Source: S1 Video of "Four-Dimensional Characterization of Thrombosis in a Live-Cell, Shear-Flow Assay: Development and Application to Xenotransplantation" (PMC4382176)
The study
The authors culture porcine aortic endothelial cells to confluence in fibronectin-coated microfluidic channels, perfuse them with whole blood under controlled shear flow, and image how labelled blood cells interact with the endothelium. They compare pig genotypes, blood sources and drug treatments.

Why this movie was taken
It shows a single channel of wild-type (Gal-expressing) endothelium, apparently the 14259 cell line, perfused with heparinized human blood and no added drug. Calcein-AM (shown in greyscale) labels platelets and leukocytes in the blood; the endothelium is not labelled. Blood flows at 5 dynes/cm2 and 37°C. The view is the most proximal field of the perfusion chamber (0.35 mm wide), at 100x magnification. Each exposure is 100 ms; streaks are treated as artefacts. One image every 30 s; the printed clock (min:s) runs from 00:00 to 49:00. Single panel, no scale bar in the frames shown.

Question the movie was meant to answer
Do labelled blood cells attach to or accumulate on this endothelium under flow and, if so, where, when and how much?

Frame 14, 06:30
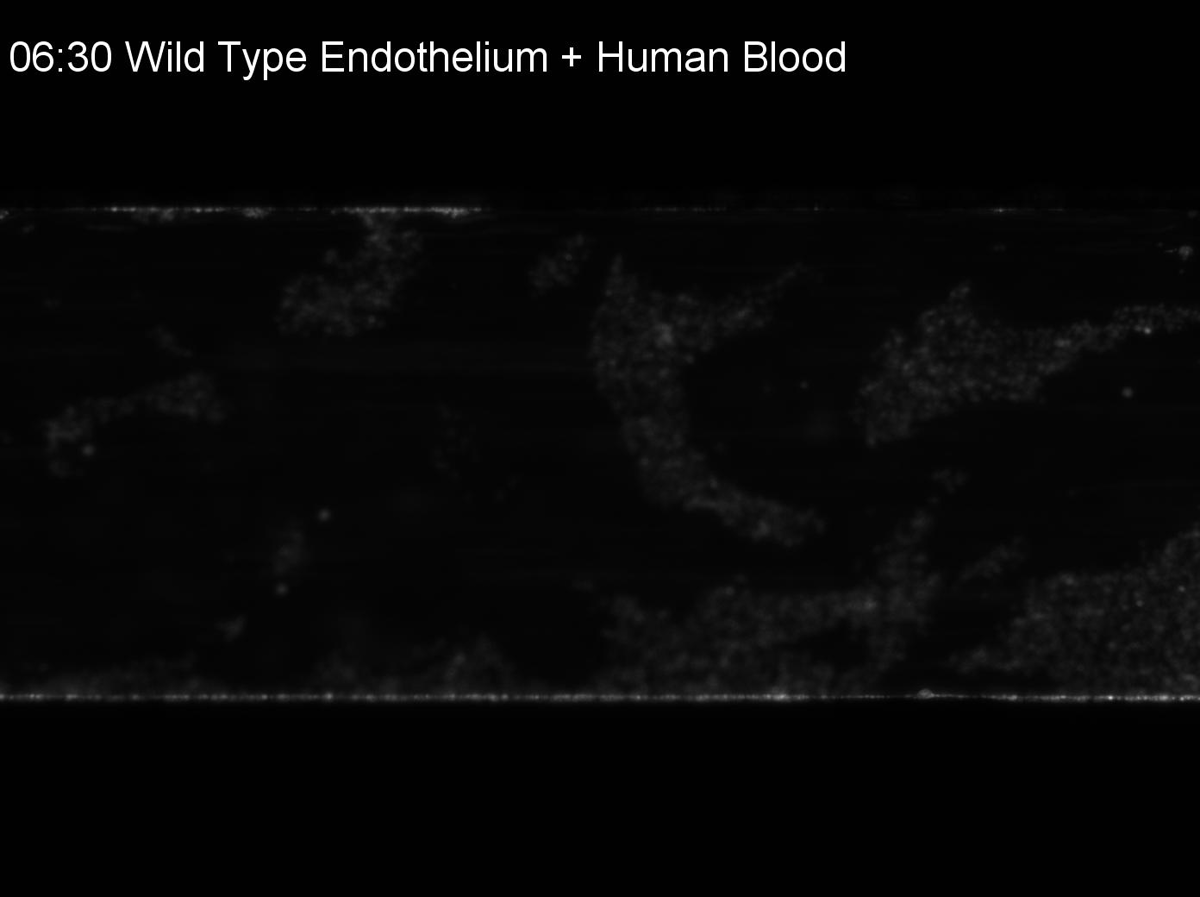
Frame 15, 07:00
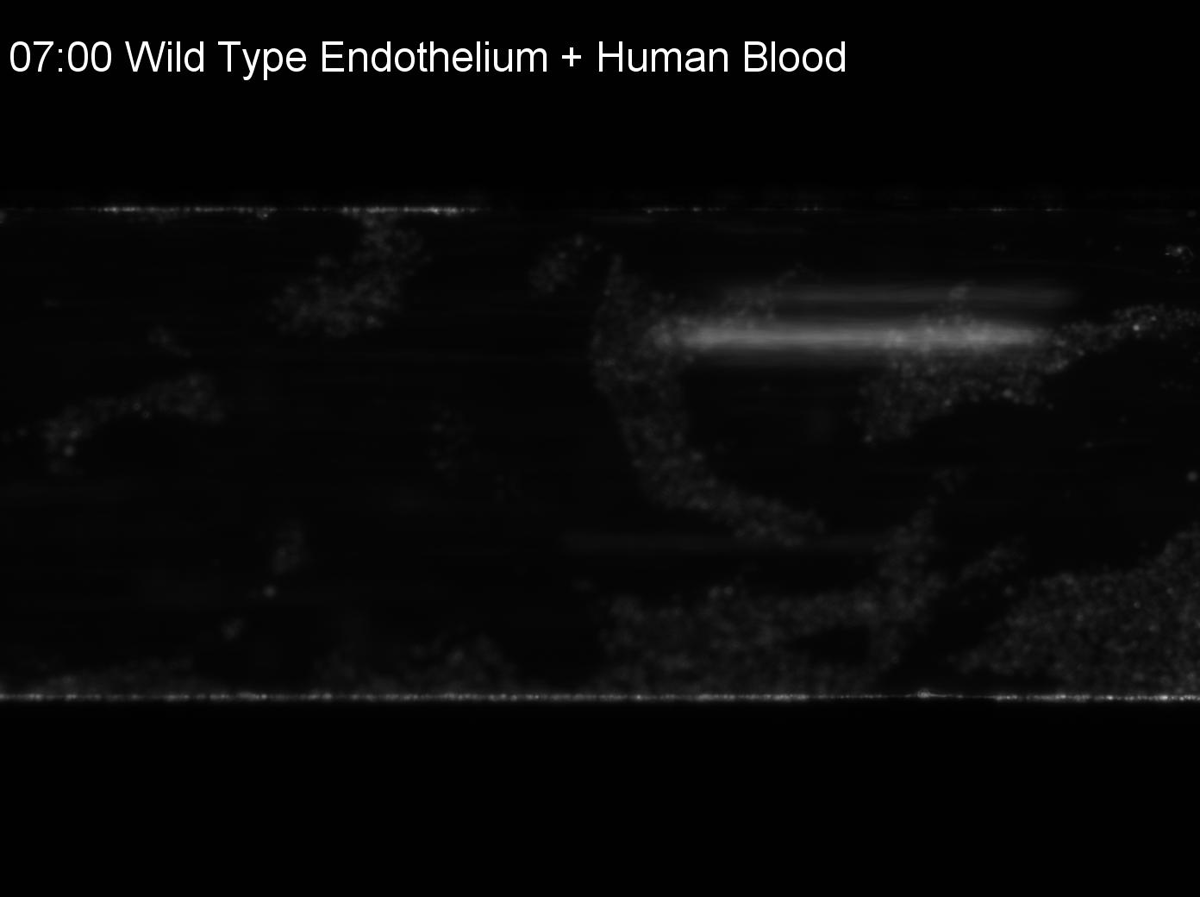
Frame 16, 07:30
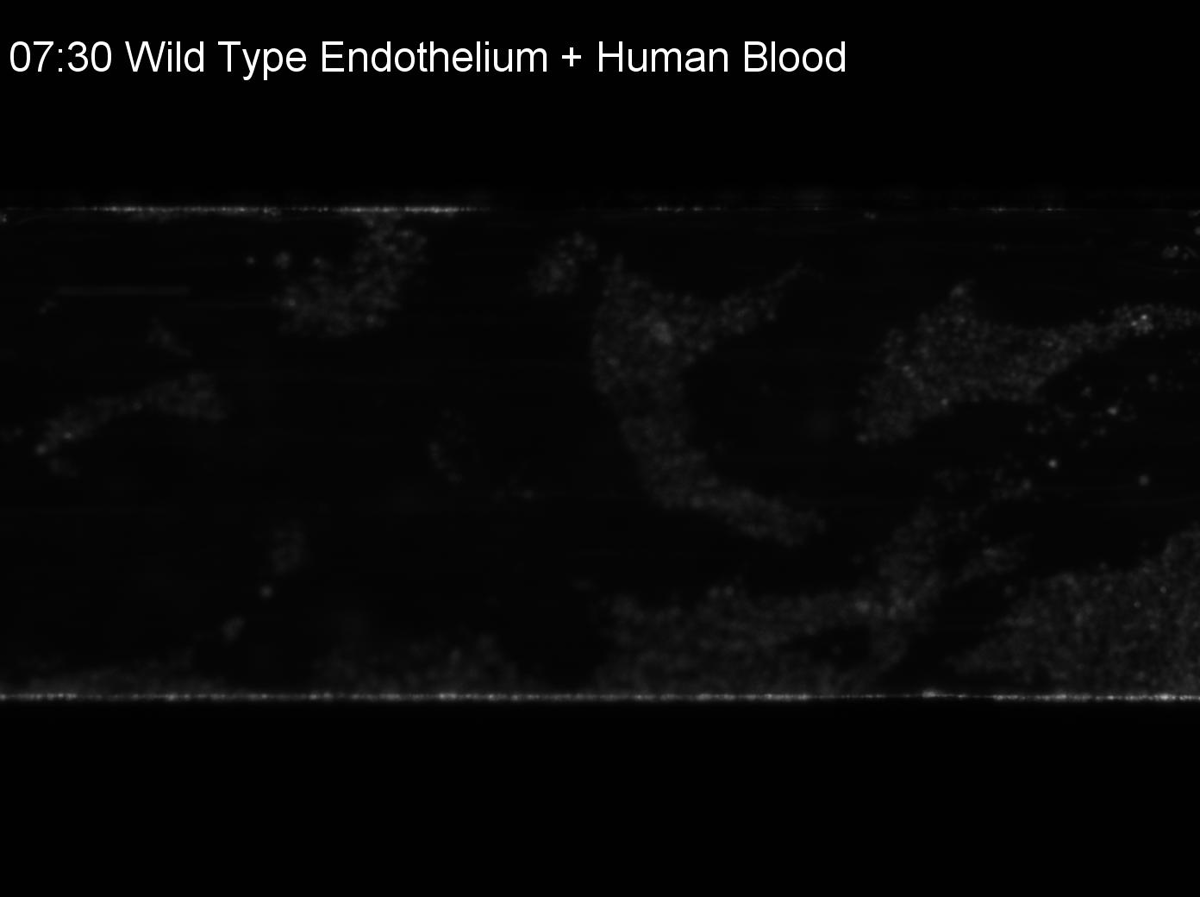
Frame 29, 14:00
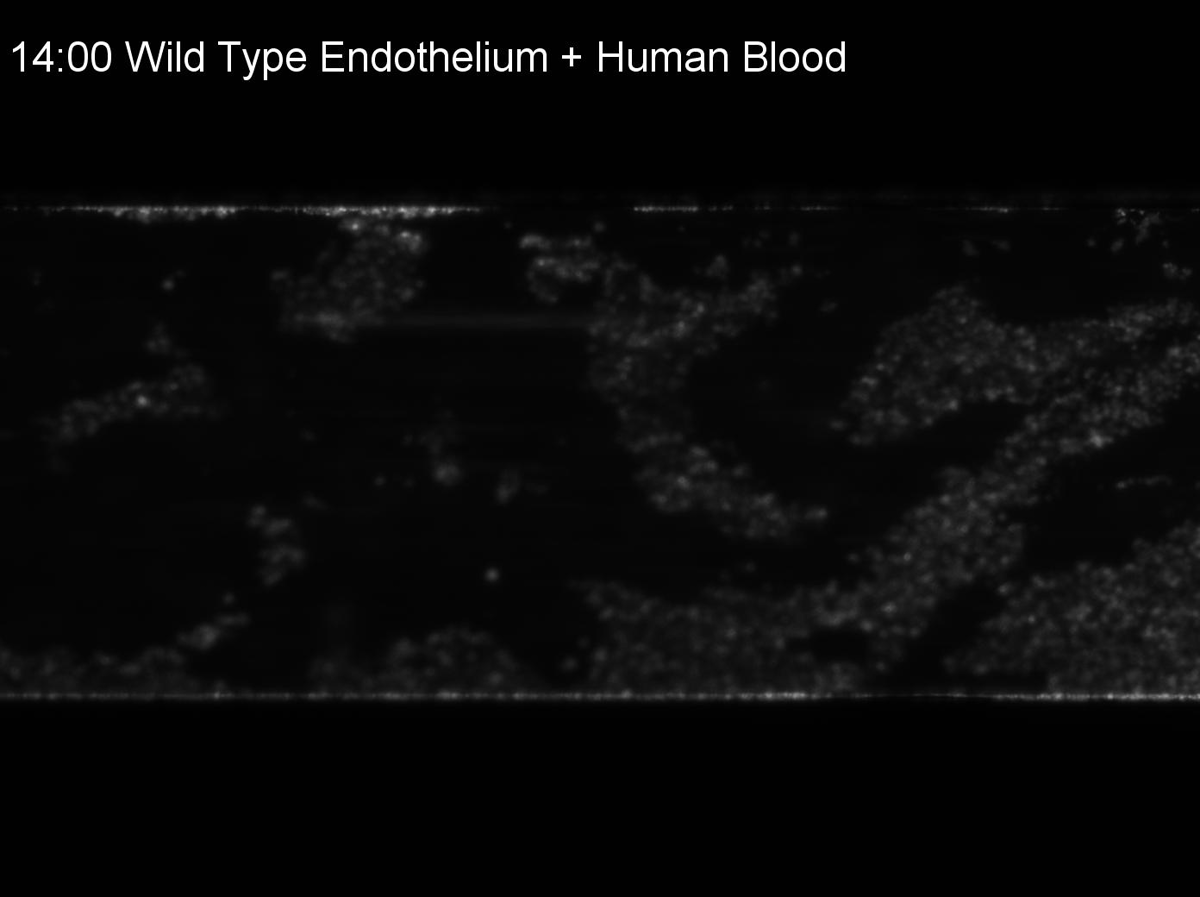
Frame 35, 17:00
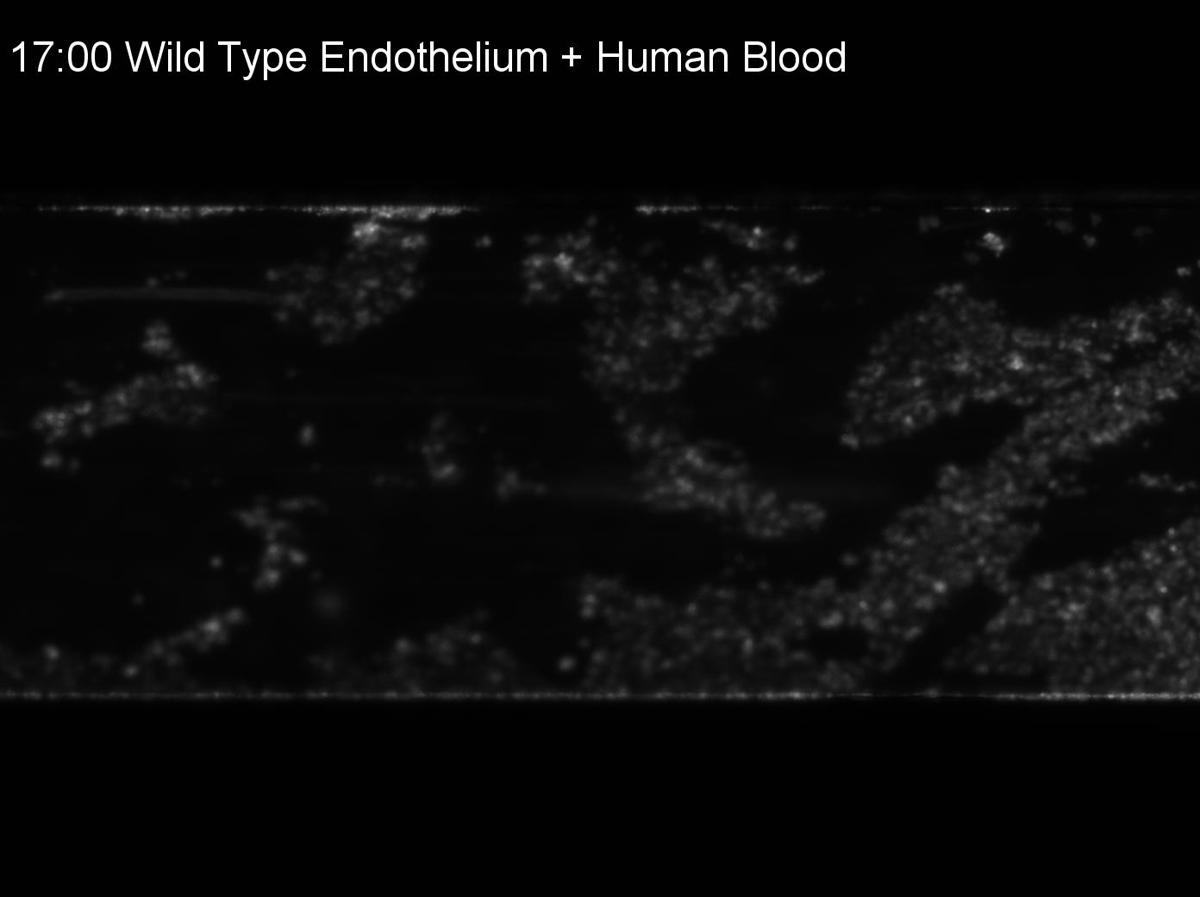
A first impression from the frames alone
A bounded lane of bare surface becomes adhesive within about a minute, then fills in. Seen: the lane is almost empty at 07:00, carries dozens of single puncta at 07:30–08:00, and is a dense band by 14:00. Adjacent dark strips on both sides stay nearly clear, and the older patch outlines do not move. Inference: platelet supply did not change, because neighbouring surface gained little. The surface of this strip changed, perhaps by retraction of an endothelial sheet, local von Willebrand factor release, or antibody and complement activation. Slow capture at the edges of old patches would give a creeping front, not seeding along the whole lane. This may be a timed readout of a local endothelial event.

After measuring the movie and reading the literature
A strip of vessel lining suddenly catches platelets
In one blood-perfused channel lined with pig vessel cells, a strip about 40 by 250 micrometres that had caught almost nothing for seven minutes became dotted with small bright spots, probably platelets, along its whole length within about a minute, as if the cell lining there had opened or come away; the lining itself was not imaged.

Whether the cell lining opened is untested: the endothelium is unlabelled, and no image shows it in this field. What follows is one event in one wild-type channel.

For seven minutes a diagonal strip catches almost nothing, although sharply bounded patches of puncta, probably platelets, lie on both sides. Then it switches. It holds one punctum in frame 14, eight at 07:00, 46 at 07:30 and 67 at 08:00, and reaches the density of older patches within minutes. Elsewhere on bare surface, 0 of 68 tiles gained three or more puncta, against 5 of 5 in the strip; 0 of 417 overlapping shifted copies of the strip matched it. It measures about 248 by 39 um.

The first puncta are spread evenly along the strip and sit no closer to older deposits than expected from its area. Old edges creep only about 1 um/min, so spread from them is too slow. Drift, refocusing and previously unseen puncta are not supported. One noisier count, in a box that includes old patches, rises only about two- to four-fold.

Supply alone is unlikely, because neighbours in the same blood gained little. The surface probably changed. The simplest account is that a strip of cells retracted, tore or peeled, joining gaps that existed before recording. Its oblique shape fits cells in S1 Fig, and it ends up looking like the early patches. Abrupt activation of intact cells remains possible. The stated 100% confluence counts against large earlier gaps, and puncta persistence does not help to decide.

The GalTKO movie has a much smaller step. It starts at frame 15 in 6 of 8 analysis settings and at 17-18 in the others, and under the strictest short-window setting it barely stands out. It hints at a similar process without Gal, and at a pressure transient shared between channels, but stage jitter (r about 0.3) cannot show that the two were one run.

The paper neither describes nor plots the event. All its figures and supplementary tables were checked; Fig 1A is another channel. The nearest paper opened, PMC6918119, already shows platelets at endothelial gaps, thrombus confined to ablated bands, and cell retraction. What remains new is the timing of one apparently spontaneous switch. It also suggests a caution, by inference: some adhesion counted as platelet-endothelium binding may be binding to exposed matrix. Brightfield or membrane-labelled time-lapse of the same field would decide.

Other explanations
1. Intact cells in the strip abruptly became adhesive (VWF release, activation, antibody or complement injury), about 0.25. For: wild-type cells express Gal, human blood carries anti-Gal antibody, domains can be cell-shaped. Against: band is oblique and filled, not in flow-aligned strings; a small similar step on GalTKO argues weakly against strict Gal dependence. Untested: no VWF, IgG or C3 label.
2. Shared pressure transient as the trigger of either of the above (not exclusive), about 0.2. For: f15 in both movies at most settings; about 12 channels typically run together. Against: whether S1 and S3 were one run is unknown; stage jitter correlates weakly (r = 0.28 and 0.25, 47 steps); GalTKO timing moves to f17-18 at 2 of 8 settings; streak length at f15 (359 px) matches f21 and f28 (354, 347), though 30 s sampling could miss a transient.
3. Local supply change (embolus, redirected stream), about 0.08. For: a bright streak passes at f15. Against: flow-borne supply should give a flow-aligned deposit; neighbours gained almost nothing.
4. Slow spread from old edges, about 0.02: against uniform seeding and about 1 um/min creep.
5. Focus, gain, drift or splice, about 0.02.

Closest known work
Nearest, opened in passages: PMC6918119. Same: platelets adhere to collagen exposed through small gaps without forming thrombi; in 2D culture bound platelets disrupt junctions and cells retract; thrombus is confined to a photoablated band about 150 um long, while 10-50 um ablations heal. Differs: the ablated defect is imposed, cells are human, perfusate is platelet-rich plasma, readouts in the passages are at 1-24 h. What is left as new: the timing, to about 30 s, of one apparently spontaneous switch of a bounded strip under whole blood.
PMC10405570 (opened in passages): endothelial detachment under high flow after smoke extract and TNF; no platelet-timed onset in the passages.
PMC5897395 (opened in passages): porcine endothelium perfused in microchannels; no matching event in the passages.
PMC4927957 (abstract only): disrupted endothelium captures endothelial progenitors under flow.
PMC2367025 (abstract only): thromboxane mimic causes border retraction and gaps in bovine aortic endothelium.
Source PMC4382176 read.

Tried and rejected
Endothelial outline in a low-projection of frames 5-14: none. Along-lane or edge-inward front: none. Focus, drift, repeated frames: negative. Stage jitter to show S1 and S3 were one run: inconclusive (first attempt, a check, failed on a software error). Puncta persistence to separate VWF translocation from firm adhesion: not discriminating. Streak length as a flow gauge: no clear change, sparse sampling. Count of newly persistent puncta in a bounding box: noisy, rises only about two- to four-fold. Outcome-chosen mask checked with tile and shifted-lane nulls. My earlier single-setting claims ('about six times larger', 'GalTKO at f15') are replaced by the 8-setting results, which weaken the GalTKO one.

